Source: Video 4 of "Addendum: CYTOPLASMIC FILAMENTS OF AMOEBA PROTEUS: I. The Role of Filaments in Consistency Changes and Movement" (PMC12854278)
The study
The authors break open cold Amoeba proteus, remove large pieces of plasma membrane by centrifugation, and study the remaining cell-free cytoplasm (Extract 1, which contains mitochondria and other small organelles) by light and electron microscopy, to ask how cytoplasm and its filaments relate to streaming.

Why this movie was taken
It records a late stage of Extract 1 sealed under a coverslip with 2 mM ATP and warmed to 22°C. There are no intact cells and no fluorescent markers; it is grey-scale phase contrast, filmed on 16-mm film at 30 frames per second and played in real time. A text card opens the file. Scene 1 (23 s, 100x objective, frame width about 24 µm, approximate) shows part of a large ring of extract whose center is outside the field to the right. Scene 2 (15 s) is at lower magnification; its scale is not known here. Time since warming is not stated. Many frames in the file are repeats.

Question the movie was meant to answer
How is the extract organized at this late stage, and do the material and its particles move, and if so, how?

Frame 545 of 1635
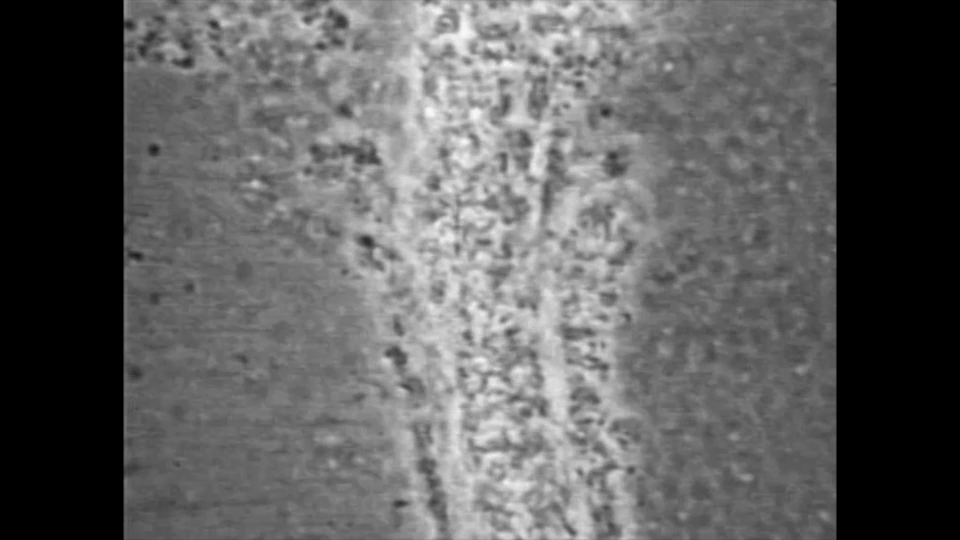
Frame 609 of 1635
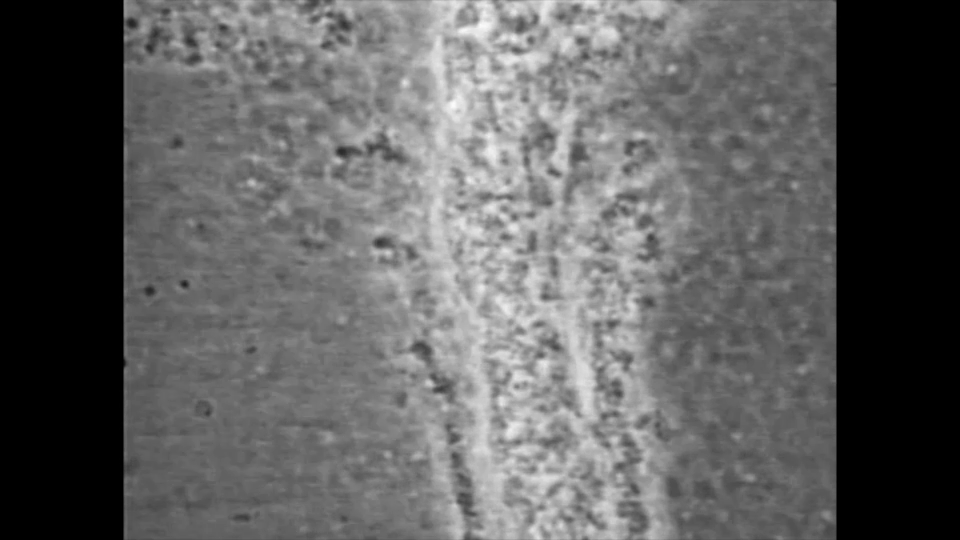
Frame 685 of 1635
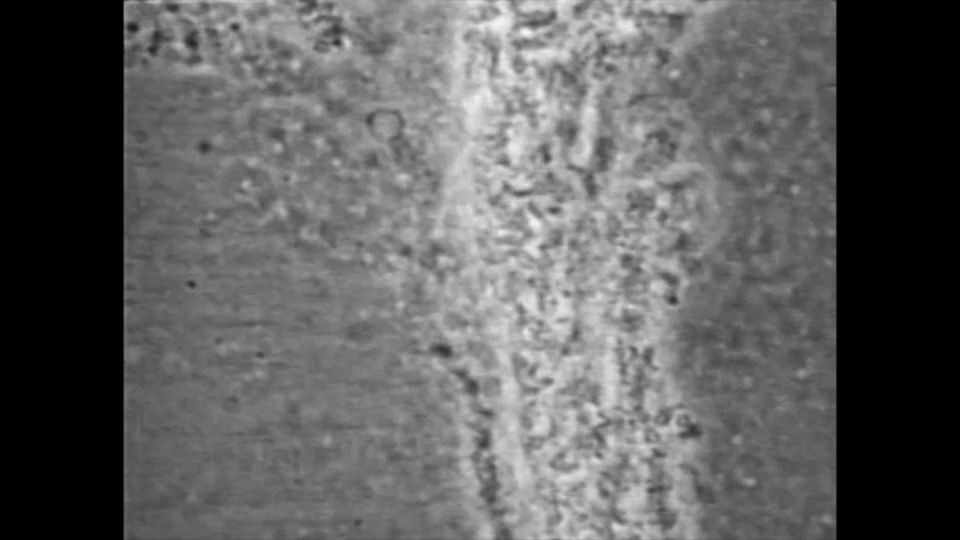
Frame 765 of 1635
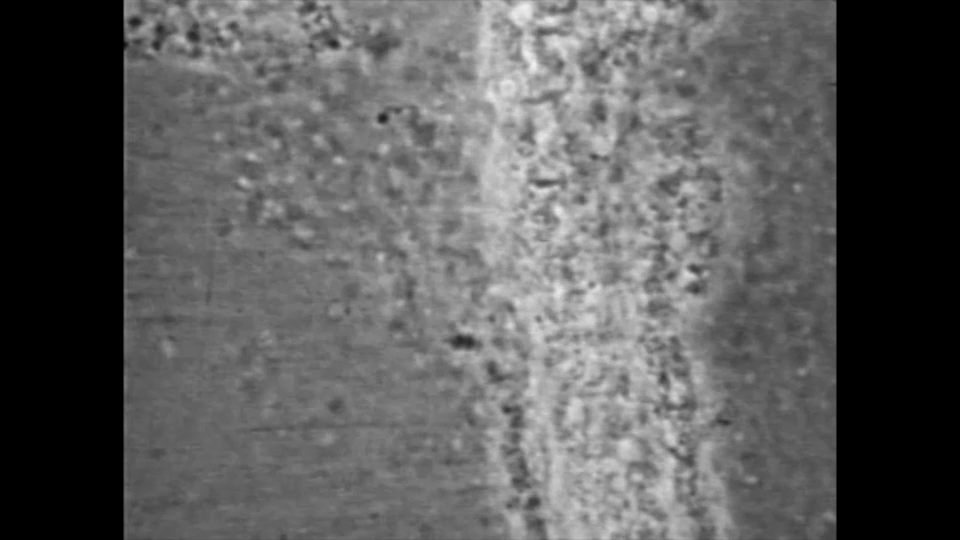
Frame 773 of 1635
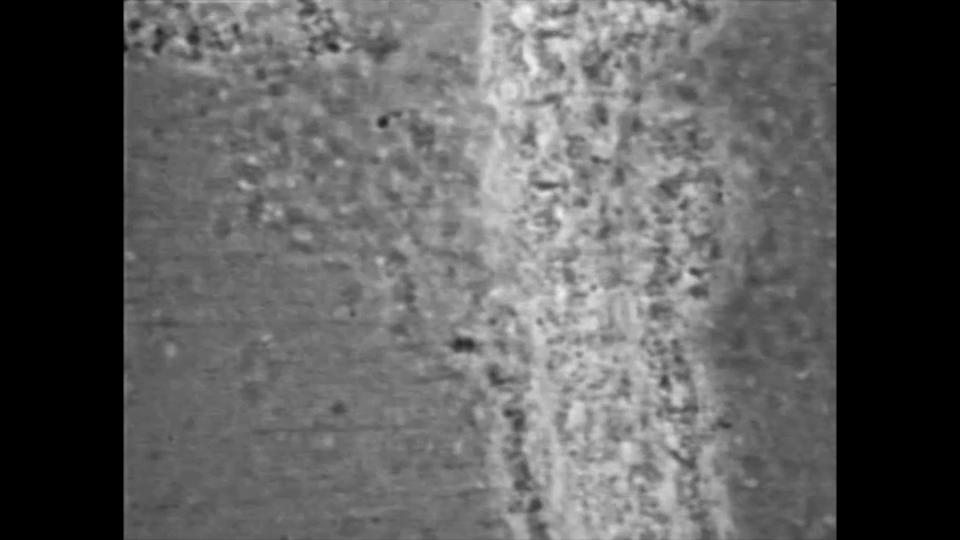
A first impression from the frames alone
A dark chain of organelles gives way to a ring or loop that opens, shows dark knots on its rim and closes again larger. The notes treat the round vesicle as coming into view and then changing with focus. The sheets suggest a longer history. A dark granule cluster (513-560) draws out into an irregular chain (607-609). A hooked thread lies at the inner end of that chain at 653, and a closed, slightly polygonal ring about 1.1 µm wide is there at 685. It is then a dark knot with an open arc (700-793), a knot (840), two knots on opposite sides (886), and a ring about 1.5 µm wide with dark caps (913-933). A vesicle crossing focus is the simplest reading. But the place and order also fit a granule-bearing fibril curling into a loop. Motile fibril loops and polygons are known from isolated cytoplasm of characean algae. That this is such a loop is a guess.

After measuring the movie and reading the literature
Likely a vesicle in changing focus, not loop
In broken-open amoeba cytoplasm, what looked like a chain of granules curling into a loop that opens and closes again is better read, in this single case, as a separate vesicle about 1 micrometre wide with dark granules beside its rim, which fades, reappears at the same size and lurches backward as one body.

No focus series, membrane dye or actin label exists, so the tests that would settle this cannot be run. Depth change is an inference, and everything here concerns one body in one scene.

The first reader saw a dark chain replaced by a ring that opens, shows dark knots and closes again larger, and wondered about a fibril curling into a loop. The single images are real. Circle fits exceed every null fit in 9 of 9 tested frames at 655-715 and 12 of 16 at 889-934. In between, at 760-883, they are close to the null, so continuity there depends on the dark left knot and a faint rim.

Two links in the story fail. First, chain and ring are separate objects in 13 of 15 frames tested between 643 and 691, about 1 µm apart and joined only by a short tail. This was the reader's own refutation. Second, the ring does not come back larger: 1.03-1.06 µm across in seven early frames, 1.00-1.05 µm in eight late ones. Only the distance between the dark caps grows. The left knot shifts about 50 degrees in nine seconds, without circulating.

A vesicle whose own depth or tilt changes fits best. In cold Video 2, where the source reports only Brownian motion, a ring emerges from the background and then holds its size, so an active fibril is not needed. Several results do not help this reading. The whole field did not defocus. The chain signal fades as the ring signal rises. The interior goes from bright to slightly dark, but the Video 2 ring shows no such reversal, and its fade-out could not be measured. I therefore no longer count the interior change as proof of a focus pass.

One motile event remains. After about 868 the ring and both caps move together, up and left, away from the constricting ring's centre: about 1.4 µm in just over two seconds. Eight neighbours move at most 6.4 pixels meanwhile, against 25-29 for the caps. The cause, tension release or transport on a fibril, is untested; a dark streak meets one cap, but attachment is not shown. The source already points viewers to particles moving on fibrils behind the ring, and a review records vesicle transport on actin by amoeba myosin-I.

Neither source figure shows the experiment, and the 1970 paper was unavailable. The loop is unlikely, and what remains is one vesicle-like body behaving in a familiar way: low interest.

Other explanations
1. Granule-bearing fibril curling into a loop, about 0.08. For: beads, an arc and tail at 649-667, opposite timing of chain and ring signals, a dark streak at the right cap at 898-934. Against: coexistence in 13 of 15 frames, equal diameter, no circulation, similar rings in nonmotile extract.
2. Vesicle opening and resealing, about 0.05. For: only an arc remains at 745-820. Against: same diameter afterward, gradual fade. Not directly excluded.
3. Film or compression artefact as cause of the ring, about 0.02. Frames 673-688 and 769-784 are smeared or jumped, but the ring is clear in many clean frames.
4. Something else, about 0.03.
Within the vesicle reading: two different vesicles at 649-720 and 838-934, about 0.15. For: near-null fits in between. Against: left knot tracked from 697 to 934, equal diameters.
For the lurch: field jitter or bulk flow is against the neighbours. Brownian motion: one Video 2 ring shifted about 14 px in 72 frames against about 41 px here; one comparison, suggestive only. Elastic release against transport on a fibril: undecided.

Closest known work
Nearest opened: PMC12854278, the same movie. Same: vesicles in the extract; particles moving behind the ring. Different: this body is not described. PMC10693453 (opened at matching passages), review stating that Acanthamoeba myosin-I transports membrane vesicles along actin filaments. Same: vesicle motion as one reading of the lurch. Different: other amoeba, isolated organelles and purified motor; no motor identified here. PMC5155589 (abstract only): superdiffusive particle motion in living Acanthamoeba; not extract. PMC12867714 (abstract only): Chara myosin XI and curved actin motion in vitro; no granule loops in extract. Characean fibril polygons: no open paper found and a guessed id was unavailable, so that comparison is untested.
Left as new: only the description of one vesicle-like body fading and lurching, familiar in kind.

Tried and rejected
Unguided ring search: drifted to gel texture and its lower radius limit when the rim was weak. Closedness detector: out-of-focus bright bodies and membrane folds scored highest in Videos 2 and 3. Interior smoothness: not decisive. Interior reversal as proof of a focus pass: withdrawn, since the Video 2 control did not reproduce it. Video 2 fade-out: fit jumped to the 8-px limit at 1138-1198, so unmeasured. Shape of the lurch: a saturating exponential fits better than constant speed then stop (rms 0.79 against 1.47 px) but does not identify recoil. Frames 676, 679, 769, 772, 775, 781 and 784 were excluded from the subpixel track. Corrected on re-check: neighbour count and maximum (eight, 6.4 px), left-knot rise (14 px), and the number of late frames above the null maximum.

